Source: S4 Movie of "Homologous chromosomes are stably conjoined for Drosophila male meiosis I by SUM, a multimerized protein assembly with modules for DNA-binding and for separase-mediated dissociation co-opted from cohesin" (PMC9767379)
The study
Drosophila males pair homologous chromosomes in meiosis I without crossovers. The authors study proteins thought to hold homologs together, including UNO, which has a cleavage site for the protease separase. In UNO-TEV-EGFP, this site is replaced by three target sites for TEV protease.

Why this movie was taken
It is a control. One living spermatocyte, released from the testis, expresses UNO-TEV-EGFP (bam driver) and TEV protease (betaTub85D promoter, late spermatocytes), but is heterozygous for a uno null mutation, so it also makes normal UNO. His2Av-mRFP (magenta) marks chromosomes; green is UNO-TEV-EGFP. Single panel, maximum intensity projections, one z-stack every 45 s, clock 0:00:00 to 0:59:21 (h:min:s). The same sequence plays three times, so the clock restarts: first with standard green display, then with enhanced green, then enhanced green alone in grey. Red display was adjusted over time by hand. Scale bar 3 µm.

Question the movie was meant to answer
How do the chromosomes and the UNO-TEV-EGFP signal behave during meiosis I when TEV protease and normal UNO are both present?

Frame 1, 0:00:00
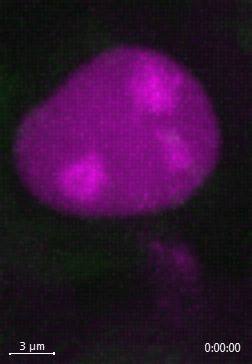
The cell is a primary spermatocyte shortly before its first meiotic division. Drosophila males make no crossovers, so each homolog pair must be held as a bivalent by conjunction proteins, including UNO, until the spindle has bi-oriented it. Separase is then thought to cut UNO at anaphase I, letting homologs part. UNO-TEV-EGFP lacks the separase site but can be cut by TEV protease, made late in this cell. Normal UNO from the remaining wild-type allele should resist TEV, so the control asks whether it keeps bivalents intact until a normal anaphase, and what becomes of the TEV-sensitive pool.

The nucleus is still in late prophase I. His2Av-mRFP fills a nucleus about 14 µm across and stops sharply at its edge, so unincorporated histone is still confined and the envelope probably remains a working barrier. Chromatin lies in three separate, diffuse territories, as expected for bivalents that have not fully condensed. The two larger ones are probably the major autosomes and the smaller one the X-Y pair; the tiny fourth chromosomes are not resolved. UNO-TEV-EGFP is barely detectable, with only a faint patch at one end of the small territory, plausibly the X-Y pairing site in the rDNA. Low expression or TEV cleavage already under way could each explain this.

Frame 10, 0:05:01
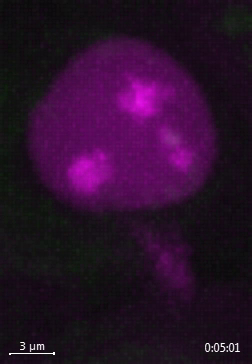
The spermatocyte is condensing its bivalents as it moves toward prometaphase I. Over five minutes the two large territories shrink from diffuse clouds into smaller, clumpier masses, probably as condensin compacts the chromatin. The upper one also draws in from the nuclear edge, consistent with chromosomes letting go of the envelope. Each territory stays a single mass with no sign of homologs separating, so conjunction appears to hold, although no visible spindle pull is testing it yet.

The nucleus becomes rounder, narrowing to about 12.5 µm, and still has a fairly sharp boundary. Nucleoplasmic His2Av-mRFP falls from about 55% to 40% of the chromatin signal, starting after 0:03:21, while the chromatin itself stays about equally bright. A display change alone would dim both, so the envelope is probably starting to leak unincorporated histone, although chromatin compaction also raises the contrast.

UNO-TEV-EGFP persists as a faint patch at one end of the probable X-Y bivalent, slightly more distinct as the chromatin compacts. TEV has therefore not eliminated this pool so far.

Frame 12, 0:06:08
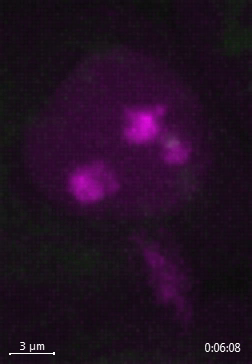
The spermatocyte is entering prometaphase I: its nuclear envelope has lost its barrier function. Nucleoplasmic His2Av-mRFP drops from about 40% to 17% of the chromatin signal within about a minute and the once sharp nuclear edge fades to a faint outline, while the bivalents dim only slightly. A display change would scale both, so unincorporated histone is leaking into the cytoplasm. In fly spermatocytes, membranes persist around the spindle after becoming leaky (PMC8870657), which may be why an outline remains.

The bivalents keep compacting. The upper large one moves a little over 1 µm inward, close to the probable X-Y bivalent, possibly because spindle microtubules are gaining access, though these are unlabelled. Each bivalent remains one mass, so conjunction still holds.

UNO-TEV-EGFP stays at one end of the X-Y bivalent, now tucked tightly against its chromatin. This pool therefore outlasts the loss of the nuclear barrier, as expected if it is chromosome-bound rather than freely diffusing.

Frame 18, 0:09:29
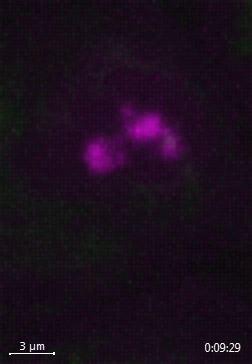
The bivalents are now gathering, which fits spindle microtubules capturing their kinetochores in prometaphase I. The outlying large bivalent holds its position until about 0:07:49, then moves roughly 2 µm inward, cutting its distance from the other large bivalent from about 5 to under 4 µm. The X-Y bivalent also closes on its large neighbour until the two nearly touch.

The upper large bivalent changes shape and now has a small protrusion on the side away from X-Y. This could be a centromere region pulled poleward, an arm turned into view, or a fourth chromosome. Every bivalent remains joined, so conjunction is probably beginning to bear spindle force, though bi-orientation cannot be judged.

Nucleoplasmic His2Av-mRFP falls almost to background while chromatin stays clearly visible, so unincorporated histone continues to disperse.

UNO-TEV-EGFP stays with the X-Y bivalent. It briefly stretches along the chromatin as the bivalent elongates, then becomes compact again. TEV has still not removed this pool, though partial cleavage cannot be excluded.

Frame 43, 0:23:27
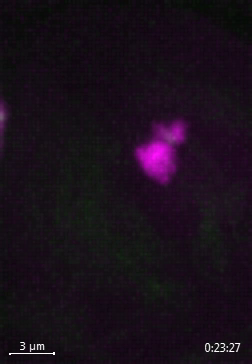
The spermatocyte is congressing its bivalents into one compact group, moving from prometaphase toward metaphase I. The two large bivalents close from about 3.3 µm apart at 0:11:43 to touching at 0:13:57, and by 0:16:45 they can no longer be told apart. X-Y stays alongside as a distinct smaller mass. The small protrusion seen earlier separates as a dot at 0:11:43, then is lost among the others. It could be a fourth chromosome, but that chromosome carries very little His2Av-mRFP (PMC7529252), so an autosomal arm or centromere region remains as likely.

Once gathered, the group stays together for about seven minutes while its outline changes and X-Y swings around the autosomes. The autosomal mass develops tapered corners, probably where kinetochores are pulled, though whole-spindle rotation could also alter the view. No homologs separate, as expected if TEV-resistant normal UNO sustains conjunction under spindle tension.

UNO-TEV-EGFP remains on X-Y. By 0:23:27 X-Y looks two-lobed with the signal near the junction, which fits X and Y pulled oppositely but still linked at their pairing site. TEV has therefore not cleared this pool.

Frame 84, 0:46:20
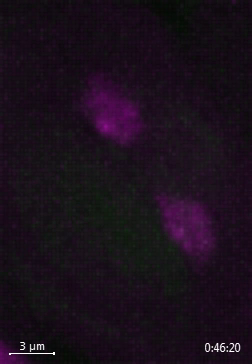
The spermatocyte passes through anaphase I: homolog conjunction holds under tension, then is released. Until at least 0:34:36 the bivalents remain grouped, with UNO-TEV-EGFP at the junction of the X-Y lobes. By 0:38:31 the autosomal mass has stretched along the future division axis and the X-Y signal is no longer clear in this display, while the X and Y lobes are still under 2 µm apart. Two faint dots run ahead of the rest along this axis, about 6 µm apart at 0:38:31 and 9 µm at 0:39:04. They may be fourth chromosomes separating early, or stretched centromere regions. By 0:42:25 the main homolog sets move toward opposite poles, still linked by a trailing strand, probably stretched arms. That strand has gone by 0:46:20, leaving two tapered masses about 9 µm apart, in late anaphase.

A neighbouring cell still shows an UNO-TEV-EGFP spot at 0:42:25, so bleaching alone is unlikely to explain the loss. Because this UNO lacks the separase site, separase probably cuts normal UNO and collapses the shared complex, releasing the TEV-sensitive pool, perhaps already cleaved. The movie cannot distinguish this from late TEV cleavage.

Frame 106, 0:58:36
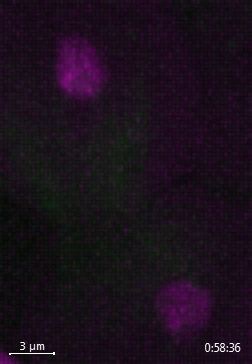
The spermatocyte elongates its spindle and then settles into telophase I, carrying the separated homolog sets to the far ends of the cell. The chromatin masses move from about 9 to 14 µm apart by 0:50:14, then slow and level off near 17 µm after 0:56:22. This fits anaphase B, with antiparallel midzone microtubules probably sliding apart until the spindle reaches its final length, though microtubules are unlabelled.

The two masses lose their tapered corners and end up rounder, as expected once kinetochore pulling eases and envelopes reform. They start with nearly equal His2Av-mRFP signal at 0:46:20. One later looks about a quarter smaller and also dimmer, more likely because it changes depth than because it loses chromosomes. There is no bridge or laggard, so normal UNO probably sustained a conjunction that was then fully released, without gross missegregation. Pole-specific chromosome errors cannot be resolved.

UNO-TEV-EGFP forms no spot on either mass; only a faint cytoplasmic haze remains, possibly dispersed fragments or autofluorescence. The cytoplasm's edge seems to draw inward between the nuclei, perhaps a cleavage furrow, but this is uncertain without a membrane marker.

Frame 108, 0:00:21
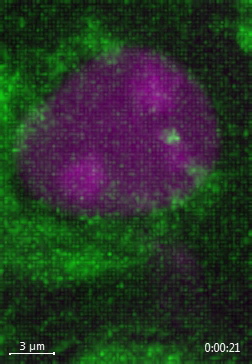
The spermatocyte is back in late prophase I because the recording has restarted with enhanced green display, so the brighter signal is not new UNO. In the first run's last half minute, the telophase I masses did not visibly change.

With the gain raised, UNO-TEV-EGFP clearly concentrates in an irregular cluster about 1 µm across at one end of the probable X-Y bivalent, supporting the pairing-site reading. The two large autosomal bivalents show no comparable spot. UNO may be sparser there, as other work on male conjunction proteins suggests, or TEV may already have removed some. A second patch at X-Y's outer end merges with signal at the nuclear edge and could be projected cytoplasm.

The cytoplasm carries a patchy haze that the nucleus largely lacks. Small free EGFP fragments should enter the nucleus, so autofluorescence or organelle-bound signal is likelier. Because haze exists before anaphase, the late haze I noted need not be fragments released by cleavage.

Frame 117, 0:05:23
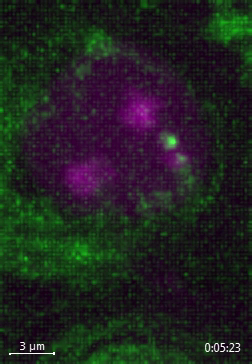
The spermatocyte gathers its X-Y conjunction complex into a tighter structure as the bivalents condense. UNO-TEV-EGFP changes from an irregular, speckled cluster into a rounder body by 0:03:09, then a smaller, brighter focus by 0:05:23. Compaction of the pairing-site rDNA as the nucleolus disassembles probably packs the existing UNO more densely; new UNO loading is possible but not needed. TEV produces no visible loss of this pool.

At 0:05:23 a weaker second focus lies about 1.3 µm away, directly on X-Y chromatin. My earlier reading of signal near there as projected cytoplasm is now less certain: this may be a second UNO site, but one view cannot settle it. The autosomes, still intact bivalents, show no clear UNO focus.

Nucleoplasmic His2Av-mRFP drops mainly after 0:04:16, to roughly a third of the chromatin signal, as the nuclear edge blurs and the upper autosome moves inward. The chromatin keeps its brightness, so this fits the beginning of envelope leakage better than a display change.

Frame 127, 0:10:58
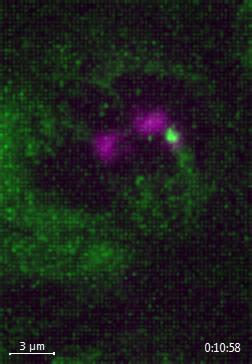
The spermatocyte moves through envelope leakage into prometaphase I and draws its bivalents together. The outlying autosomal bivalent stays put until about 0:08:10, then travels roughly 2.5 µm inward by 0:09:51 and stops. A sudden run like this fits kinetochore capture by the unlabelled spindle better than gradual nuclear shrinkage. X-Y settles close beside the other large bivalent, and all stay joined.

UNO-TEV-EGFP keeps its compact focus on X-Y throughout. Its brightness rises and falls without net loss, probably as the bivalent turns or changes depth, so TEV is not visibly depleting this pool. The second focus I proposed at 0:05:23 does not persist; haze reaching X-Y's outer end explains it better.

Nucleoplasmic His2Av-mRFP disperses, yet the haze remains largely outside the chromosome-containing region, advancing only along the side near X-Y. Soluble EGFP fragments should have spread in once the barrier leaked, which strengthens the organelle-bound or autofluorescent reading. Membranes probably still surround the forming spindle and exclude organelles.

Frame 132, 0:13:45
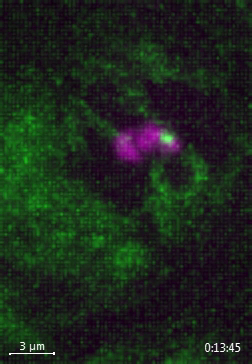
The spermatocyte finishes drawing its bivalents into a single row, probably as kinetochore microtubules haul them toward a common spindle midzone. The autosomal bivalents stay about 3.3 µm apart until 0:11:31, close to roughly 2.2 µm by 0:12:05, and touch by 0:13:12 at about 1.6 µm. They then tilt relative to each other but remain distinguishable, and no homologs part, so conjunction holds.

UNO-TEV-EGFP remains a compact focus on X-Y without clear loss. By 0:13:45 chromatin extends past the focus on its outer side, placing UNO within X-Y rather than capping its end. This suggests X and Y are already being pulled to either side of their pairing site, earlier than I could tell in the first run, though rotation could give the same view.

The haze now pushes inward, nearly reaching the autosomes on one side and forming a hollow ring about 3 µm wide beside X-Y. Organelles or membranes are probably rearranging around the spindle, perhaps around an aster, though nothing here marks a centrosome.

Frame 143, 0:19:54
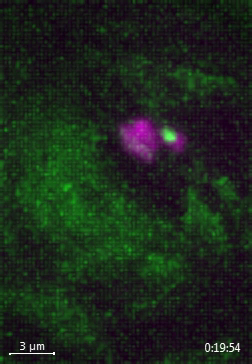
The spermatocyte packs its two autosomal bivalents into one mass while X-Y stays separate, probably as opposing kinetochore pulls bring the bivalents toward a balanced position. The autosomes are still distinguishable at 0:14:52 but read as one elongated body by 0:15:59, which then broadens, perhaps because the group rotates. X-Y briefly drifts about 3 µm from the autosomal centre at 0:15:59, then returns to roughly 2 µm, so congression appears to continue. A small dot beside the autosomes at 0:14:52 could be a fourth chromosome or an autosomal arm turned outward.

UNO-TEV-EGFP remains a strong focus on X-Y. It dims and lengthens at 0:18:47 but recovers, so TEV is not visibly clearing it. The focus sits mostly at X-Y's autosome-facing end, with only faint chromatin beyond it at times, so I called opposed X and Y pulling at 0:13:45 too early; the touching autosome probably supplied the inner chromatin.

The haze ring opens and retreats a few micrometres from X-Y, leaving a wider clear zone around the chromosomes. Organelles are probably being excluded by a growing spindle and its membranes.

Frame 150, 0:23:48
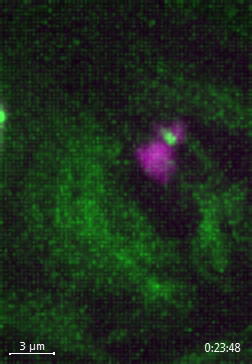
The spermatocyte is turning its chromosome group within the spindle region as it approaches metaphase I, probably because kinetochore pulls are still being rebalanced. X-Y stays almost in place while the autosomal mass swings nearly 2 µm around it, mostly between 0:21:01 and 0:22:08, then settles. The autosomes stay in one mass with tapered corners, and no homologs part, so conjunction appears to hold under tension.

X-Y chromatin now forms two lobes flanking the UNO-TEV-EGFP focus, visible from 0:22:08 and still present at 0:23:48. The lobes lie across the line to the autosomes, so an adjacent autosome cannot supply one of them, as I suspected at 0:13:45. X and Y being pulled apart around a linked pairing site is now the better reading, although rotation helps reveal it.

The focus is narrower but persists, so TEV has not cleared it. The organelle-free zone extends beyond the autosomes, consistent with a growing, still unlabelled, spindle.

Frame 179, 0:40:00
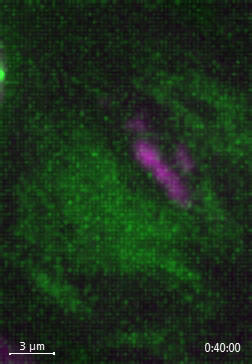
The spermatocyte holds its bivalents under tension for more than 13 minutes, then enters anaphase I and releases the homologs abruptly. Through 0:37:12 the X-Y lobes stay joined around a strong UNO-TEV-EGFP focus, while the autosomal mass narrows slightly along the future division axis, probably from poleward kinetochore pull, though rotation could contribute.

The focus is still distinct at 0:37:46, falls to a faint trace by 0:38:19 to 0:38:53 as the autosomes stretch, and is gone by 0:39:26. X and Y are only just parting then; by 0:40:00 they lie about 4 µm apart on the division axis, and the autosomes form a band about 5.5 µm long, presumably homologs separating with arms still trailing. UNO-TEV-EGFP therefore collapses before X and Y move far apart, as expected if its loss accompanies release of the link, while a neighbouring cell's spot persists. A loss completed in about two minutes favours separase cleaving normal UNO and dismantling the shared complex over slow TEV erosion, but cannot exclude TEV-cut UNO having been held in place until then.

The haze narrows the clear zone and forms bands along the axis, as expected of organelles or membranes lining a spindle; so the clear zone was not simply growing, as I suggested at 0:23:48.

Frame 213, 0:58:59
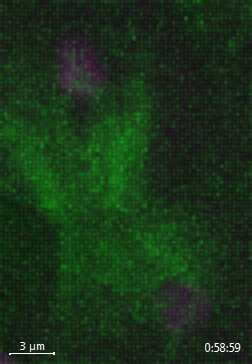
The spermatocyte completes homolog separation, elongates its spindle and now appears to be starting cytokinesis. At 0:43:21 the homolog sets are still joined by a chromatin strand, probably trailing arms, which is gone by 0:46:08. The sets then move from about 9 to 15 µm apart by 0:52:50 and level off near 17 µm as they round up. This fits anaphase B giving way to telophase I, as in the first run.

Even with enhanced gain, UNO-TEV-EGFP forms no focus on either set. Conjunction was therefore dismantled rather than inherited by one homolog. Faint diffuse signal over the chromatin could be projected haze or fragments entering re-forming nuclei.

The haze draws into bands along the spindle, and by 0:58:59 the cytoplasm narrows from both sides to a waist about 6 µm wide between the nuclei. This strengthens the furrow reading I left uncertain. In fly spermatocytes mitochondria line the spindle this way (PMC8870657), so mitochondrial autofluorescence may explain the haze, though nothing here marks them.

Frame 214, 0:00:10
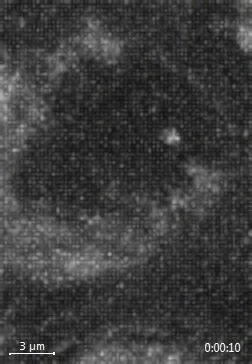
The spermatocyte is back in late prophase I: the recording has restarted with UNO-TEV-EGFP alone, so the focus has not re-formed after anaphase. UNO-TEV-EGFP is again concentrated in one irregular, speckled cluster about 1 µm across, at the place where the earlier runs showed the probable X-Y pairing site.

The rest of the nucleus is close to background, including the autosomal territories, where no focus rises above the noise. Most detectable nuclear UNO-TEV-EGFP therefore appears to be bound at X-Y, with little free in the nucleoplasm. Sparse autosomal UNO, or earlier TEV cleavage with loss of the tagged fragment, could still go undetected.

The haze forms a patchy, uneven shell around the nucleus, which favours organelles, perhaps mitochondria, over soluble EGFP. The patch near X-Y's outer end looks diffuse and runs into this shell, unlike the compact cluster, which supports cytoplasmic haze rather than a second UNO site, though chromatin is not shown here.

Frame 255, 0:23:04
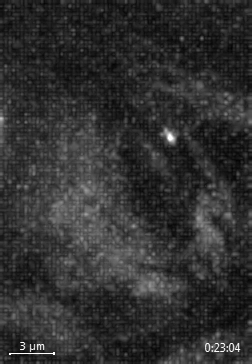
The spermatocyte compacts its UNO-TEV-EGFP pool at the X-Y pairing site and keeps it there as bivalents condense and congress. The speckled cluster becomes a round body by 0:04:05 and a tight focus by 0:07:59. Its brightness climbs unevenly, roughly doubling between the start and 0:17, with dips such as that around 0:09:06, then eases after about 0:21. Denser packing or new loading could explain the rise, while changes of orientation or depth probably cause the swings from one stack to the next. By 0:23:04 the focus is narrower and drawn out diagonally, roughly parallel to nearby haze streaks, which fits X and Y pulling on their linked site along a forming spindle, though rotation could contribute. TEV has plainly not eliminated this pool, and no autosomal foci emerge.

The haze, probably organelles, crosses much of the former nuclear space from the side away from X-Y. The large clear zone narrows to a strip roughly 4 µm wide, with thin streaks alongside, probably membranes or mitochondria lining the unlabelled spindle. Organelles therefore advance on more than the X-Y side, and the simple spindle-growth reading at 0:19:54 was too narrow.

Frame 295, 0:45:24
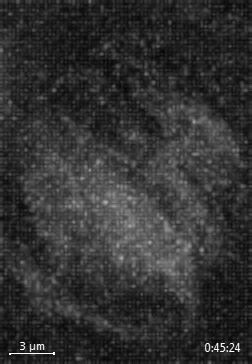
The spermatocyte holds its X-Y conjunction complex under tension, then loses it abruptly at anaphase I. The UNO-TEV-EGFP focus dims at 0:30:19 but recovers by 0:30:52, so this dip was probably a change of depth or orientation rather than TEV erosion. It is drawn out along the division axis by 0:34:14. At 0:38:08 it is weaker, with a faint tail along that axis. This may be the complex starting to come apart as X and Y separate, though earlier dimming was reversible. By 0:38:42 only about a third of that brightness remains, and by 0:39:15 no focus can be found. No daughter foci appear by 0:41:29, fitting collapse of the whole complex once separase cuts normal UNO.

The loss thus takes one to two minutes after more than half an hour of persistence. A neighbouring cell's bright spot persists at 0:41:29, again arguing against bleaching. It is gone by 0:45:24, through either its own anaphase or movement out of view.

The haze, probably organelles, fills much of the clear zone and aligns in bands along the presumed spindle.

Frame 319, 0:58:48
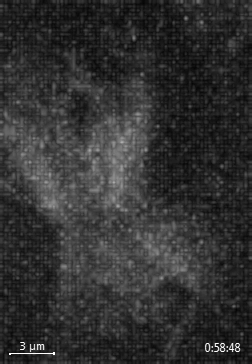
The spermatocyte now pinches its cytoplasm between the separating nuclei, so meiosis I ends in what looks like cytokinesis. Until 0:49:52 the haze, probably mitochondria, lies in a broad central band with flanking bands along the spindle axis, and these then merge. One side has a sharp, slightly concave edge by 0:54:20 that deepens by 0:56:34. The opposite side follows, with a clear notch by about 0:58:14, leaving a waist about 6 µm wide by 0:58:48. An actomyosin ring probably drives this, starting unevenly or viewed obliquely, though neither actin nor membrane is labelled.

The haze forms streams on both sides of the waist, as expected if aligned mitochondria are being shared between daughters (PMC8870657). Its persistence after the focus vanished again argues against released UNO fragments as its main source.

No UNO-TEV-EGFP focus reappears through telophase. The X-Y complex therefore stays dismantled, consistent with one-way proteolysis, though the movie cannot show which protease made the decisive cut.

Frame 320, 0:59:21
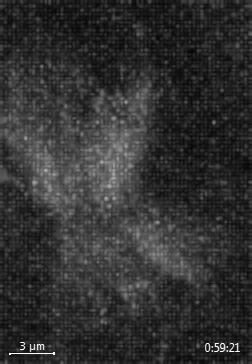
The spermatocyte is still in cytokinesis at the end of the recording, with little visible change over this half minute. The haze, probably mitochondria, now converges on the waist from both daughters in an hourglass pattern, and its stream into one daughter looks more continuous. The indentation on one side may be slightly deeper, as expected if an actomyosin ring is still tightening, but one time step in such a noisy signal cannot establish this. The cytoplasm remains joined, so abscission is not seen; in fly spermatocytes it normally stays incomplete, leaving ring canals.

No UNO-TEV-EGFP focus reappears. Across the movie, normal UNO is therefore the likely reason the bivalents stayed together despite TEV, while the tagged pool persisted on X-Y until anaphase I and then vanished. This fits separase ending conjunction through normal UNO, but how much tagged UNO TEV had already cut remains unknown, and this is one cell.

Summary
Without crossovers, this spermatocyte must hold homologs together with conjunction proteins until anaphase I. At 0:00:00 it is in late prophase I, with three chromatin territories and UNO-TEV-EGFP on the probable X-Y bivalent. The bivalents condense, and mainly between 0:04 and 0:07 unincorporated His2Av-mRFP disperses as the nuclear envelope becomes leaky. The bivalents then gather, probably through kinetochore capture by the unlabelled spindle, and the autosomes merge into one mass by about 0:16. From 0:22:08, X-Y chromatin forms two lobes around the UNO focus, consistent with opposed pulling on a linked site. The group holds until at least 0:37:12. The focus is distinct at 0:38:08, a faint trace at 0:38:42 and undetectable by 0:39:15, as the autosomes stretch and two faint dots, perhaps fourth chromosomes, run toward opposite poles. X and Y are about 4 µm apart by 0:40:00. The trailing strand is gone by 0:46:08. The sets are about 9 µm apart at 0:46:20 and 17 µm after 0:56:22, fitting anaphase B then telophase I. By 0:58:48 the cytoplasm narrows between them, probably by furrowing.

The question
The movie answers the descriptive question clearly for this cell. With TEV and normal UNO both present, bivalents stay together through prometaphase and metaphase, then separate without a lasting bridge or visible laggard (0:46:20, 0:58:59). UNO-TEV-EGFP persists on X-Y until anaphase onset, then vanishes within one to two minutes and does not reappear (0:59:21). Companion movies frame this result. In the uno-null cell with TEV (S3) no UNO-TEV-EGFP focus is detectable and chromatin is scattered along the division axis in several masses, like univalents. In the uno-null cell without TEV (S2) the focus outlasts attempted anaphase and the chromatin stays joined. Together they support normal UNO as what holds, and separase as what releases, the bivalents here. TEV activity and the fraction of tagged UNO cut are still not measured in this cell, and each condition shown is one cell. Chromosome-specific segregation errors remain unresolved.

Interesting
1. Autosomal bivalents hold together without visible UNO-TEV-EGFP foci. The S2 cell, without TEV or normal UNO, shows weak autosomal spots, and its X-Y focus is more than tenfold brighter relative to the haze. TEV may therefore have removed most tagged UNO here, or normal UNO may have taken its place. The difference is large but compares single cells and assumes similar haze. Image uno heterozygotes with and without TEV at identical settings, with autosomal loci labelled.

2. The X-Y focus tightens as bivalents condense, and its brightness roughly doubles by about 0:17, with large swings between stacks. Denser rDNA packing, new loading, depth or orientation could explain this. The tightening is clear, its cause uncertain. Measure summed 3D intensity with an rDNA marker, and photobleach the focus to test for exchange.

3. The cytoplasmic haze forms a hollow ring beside X-Y at 0:13:45, later lines the division axis and enters both daughters. A similar haze appears in S3, where no focus is detectable, so it does not depend on a visible chromosomal pool. In fly spermatocytes mitochondria line the spindle outside its membranes and are shared out this way (PMC8870657), so mitochondrial autofluorescence is likely, with the ring perhaps around an aster. The rearrangement is convincing; the identities are guesses. Image untagged cells for autofluorescence, then label mitochondria, membranes, tubulin and centrosomes.

